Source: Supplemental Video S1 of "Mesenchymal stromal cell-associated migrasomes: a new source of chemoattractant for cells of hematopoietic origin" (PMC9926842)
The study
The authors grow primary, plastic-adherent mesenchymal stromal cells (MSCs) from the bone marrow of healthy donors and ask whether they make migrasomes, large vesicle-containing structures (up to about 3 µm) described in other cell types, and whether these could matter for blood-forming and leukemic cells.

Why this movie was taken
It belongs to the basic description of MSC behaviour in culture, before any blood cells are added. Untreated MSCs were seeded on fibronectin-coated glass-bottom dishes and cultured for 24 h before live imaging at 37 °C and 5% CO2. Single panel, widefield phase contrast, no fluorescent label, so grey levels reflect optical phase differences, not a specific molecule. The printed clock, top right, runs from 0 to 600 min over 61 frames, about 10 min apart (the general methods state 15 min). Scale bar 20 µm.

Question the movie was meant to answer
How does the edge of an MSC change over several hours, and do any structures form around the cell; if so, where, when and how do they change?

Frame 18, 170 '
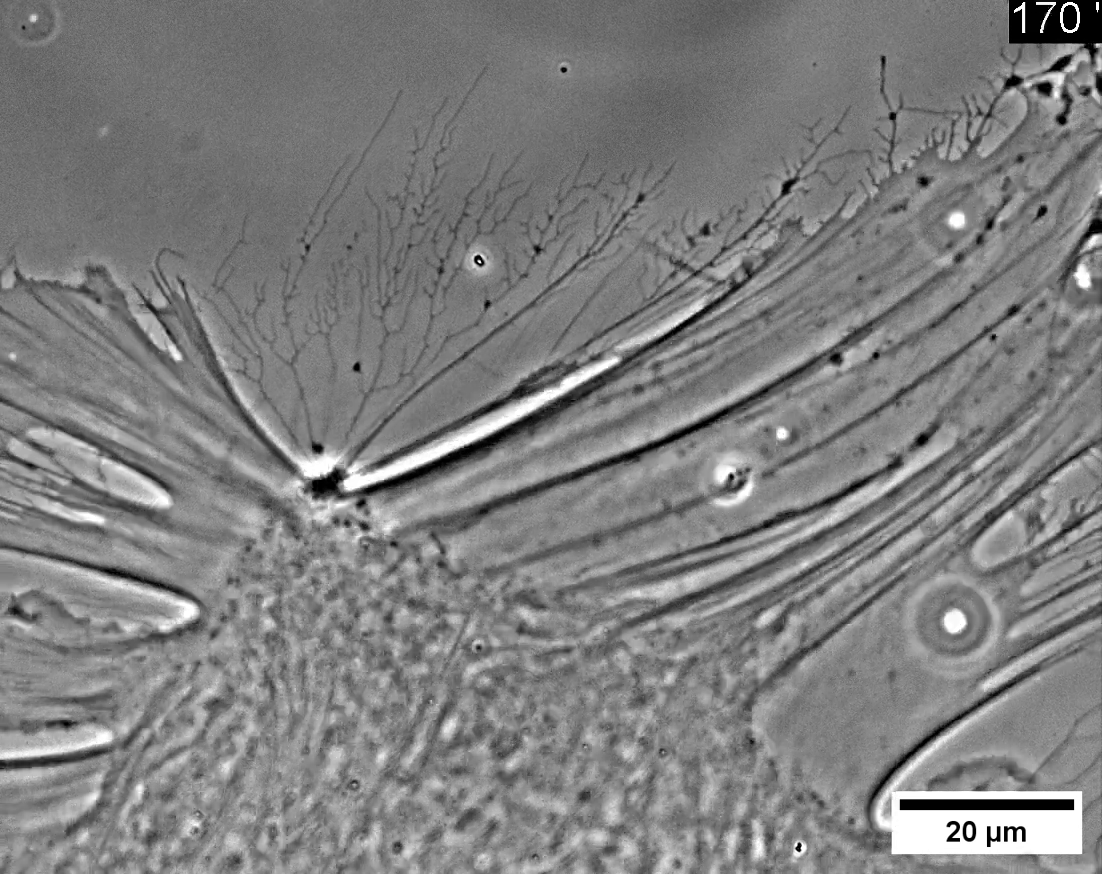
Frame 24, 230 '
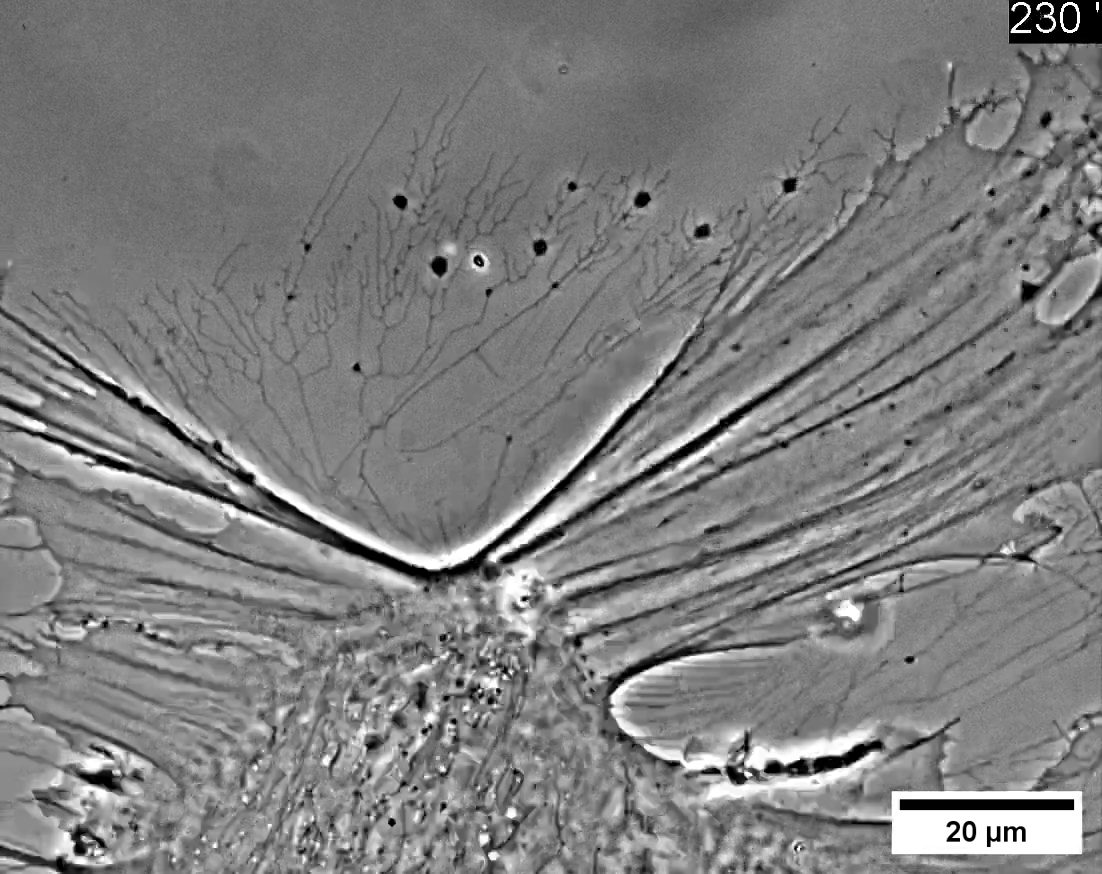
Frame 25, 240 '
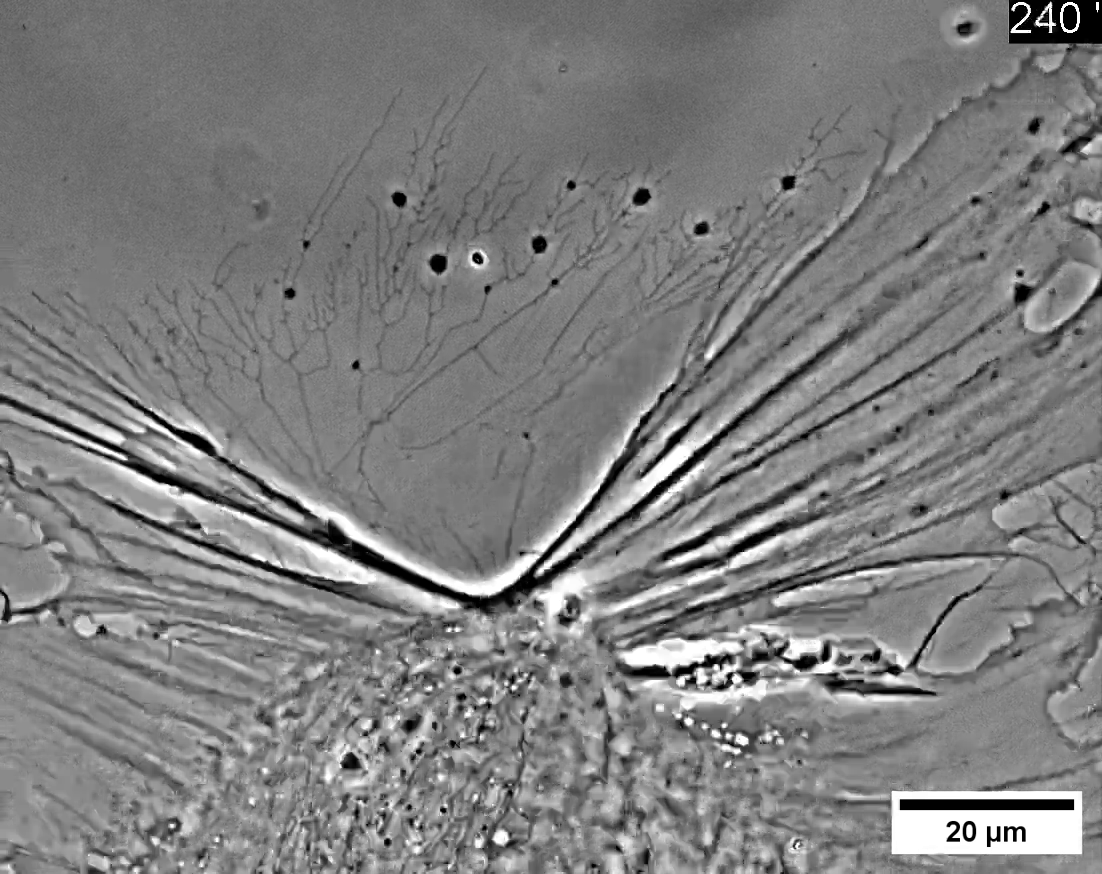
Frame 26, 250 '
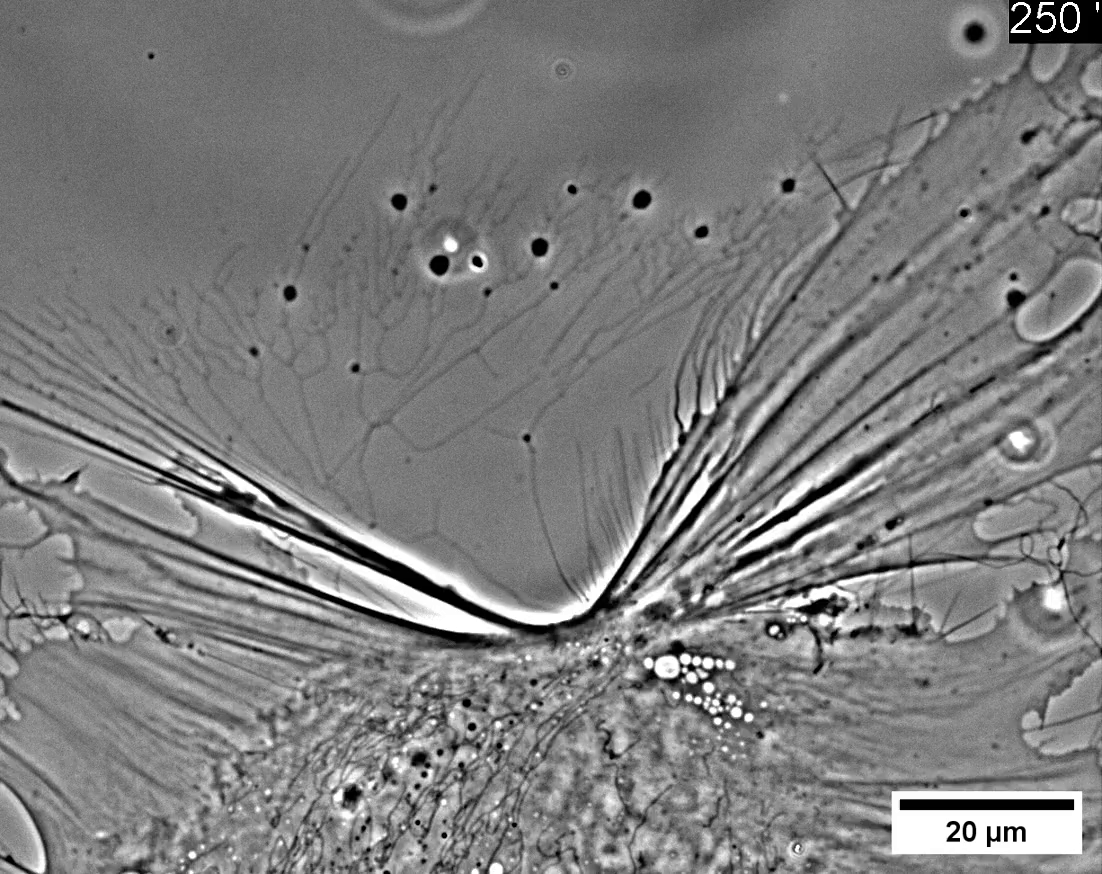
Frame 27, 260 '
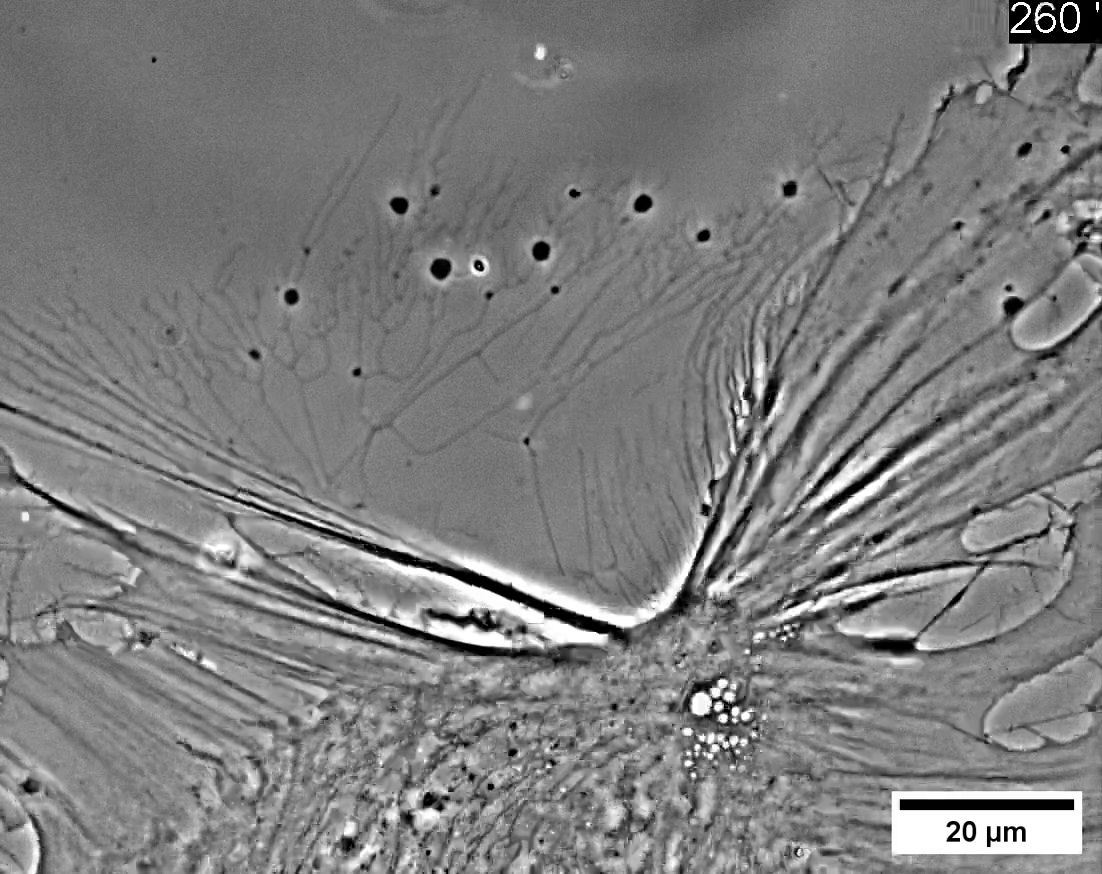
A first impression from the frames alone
Vesicles swell in place on abandoned fibres after the edge has passed and stay for hours. Seen: after the upper lamella withdraws, tiny dots on the fibres at 170-180 min become about seven round dark bodies of 1-2 µm by 230 min. Most hold position to 600 min, while the ring (probably a glass mark) keeps its size. Known: migrasomes in other cells enlarge on retraction fibres and are left behind. Inference: these are migrasomes made by MSCs. Phase contrast shows no internal vesicles or markers, and debris drifts through the field, so identity is not proven.

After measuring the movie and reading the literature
Stranded membrane fibres swell into round bodies
After the edge of one human bone marrow stromal cell pulled back, seven of twelve tracked spots on the fibres it left behind swelled to about 2 µm, and six of those seven were still there at the end, as the source paper already reports for this same video under the name migrasome maturation.

What cannot be tested comes first: these bodies carry no label, so what they are made of, and what drives the swelling, is inferred. What can be tested is whether fibre knots grow, whether they last, and whether debris or focus could imitate this.

They grow. When the upper lamella of this one cell withdraws it leaves a branched tree of retraction fibres with small knots. Of twelve bodies tracked against the fixed ring, seven enlarged clearly, most from about 1 µm to 2 µm between 190 and 290 min; two grew slightly and three not at all. One non-grower held 0.9-1.1 µm throughout and the ring held its size, which rules out focus or display scaling.

They mostly last. Six of the seven growers were followed to 600 min. Three of the twelve were lost by 330 min, and two survivors shrank, one from 1.9 to 1.2 µm. The first reader's 'hold position for hours' is right for most, not all, and one of the conspicuous bodies was already large at 170 min.

Debris needed a real control. In Video S2 dark bodies are only about 1.4 times denser on ground a cell had covered than on ground never covered (28 in 0.0176 mm2, 8 in 0.0072 mm2). That goes against using density as proof. Growth does separate them: 14 of 28 on covered ground enlarged over several frames, against 0 of 8 elsewhere, which appeared at full size or were present from the start. The other half of the covered-ground bodies were not seen to grow and may include debris. In the main movie, late arrivals at 580-600 min and a lump on the biggest body are probably debris. Video S8 starts too late to test onset.

The best explanation for the seven growers is migrasome maturation, supported by the paper's markers on comparable structures.

None of this is new. The source paper describes small triangular migrasomes maturing into large round ones, citing this video, and Fig. 1I shows this field with arrowheads on four of these bodies. One detail differs: the upper-left body is missing at 330-360 min and another grows nearby from about 390 min, so the arrowhead at 580 min most likely marks a replacement. Live imaging in rat kidney cells already showed growth and shrinking back and enlargement at branch points.

A shared trigger for onset is unsupported: six bodies, p = 0.29.

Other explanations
1. Settled debris: about 3% for the seven growers; likely for the late arrivals at frames 59-61 and the lump on B7. For: S2 has bodies of similar size on never-covered ground (8). Against: those do not grow gradually (0 of 8); in the main movie none lay in the strip above the network (727 µm2, 12 frames tested) against 4-10 objects in 1,100 µm2 of network, a count that includes some fibre pieces.
2. Focus or contrast change: under 2%. For: blur around frames 26-30 and varying contrast. Against: growth precedes the blur; B15 and the ring hold size; B5 shrinks while B7 grows.
3. Beading or blebbing of dying fibre membrane without migrasome contents: about 4%. Phase contrast cannot exclude it; persistence and the paper's markers speak against.
4. Fusion of neighbouring dots as a contributor: not excluded at 10 min sampling.

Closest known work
Nearest: PMC9926842 (source, opened), same movie, same bodies, same reading; only size traces, body losses and the B4 replacement are added here.
PMC9950420 (opened): NRK cells; swellings on retraction fibres grow and stabilise with TSPAN4, while others grow and shrink back. Same fates; different cell, with markers.
PMC10397319 (opened): PI(4,5)P2 and Rab35 gather at formation sites, Rab35 at branch points, before puncta enlarge. Same place and order; NRK cells, fluorescence.
PMC10401184 (opened): bone-marrow MSC migrasomes by TEM and markers; no growth sequence in the passages read.
PMC11081009 (search opening only): fibres can also come from retracted protrusions and carry migrasomes.

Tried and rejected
A check failed on an import, a check on syntax, a check returned nothing; each was rerun in another form. Fixed-position measurement lost bodies to stage drift and was replaced by ring-referenced tracking. S2 traces in a check are contaminated while the cell lies on top; a check uses only times after uncovering, and two of its 'step/const' entries read zero at the body position, so it is a rough sorter. Body density as proof of migrasomes was tested in S2 and does not discriminate. Integrated darkness was dropped because dark pixels clip.

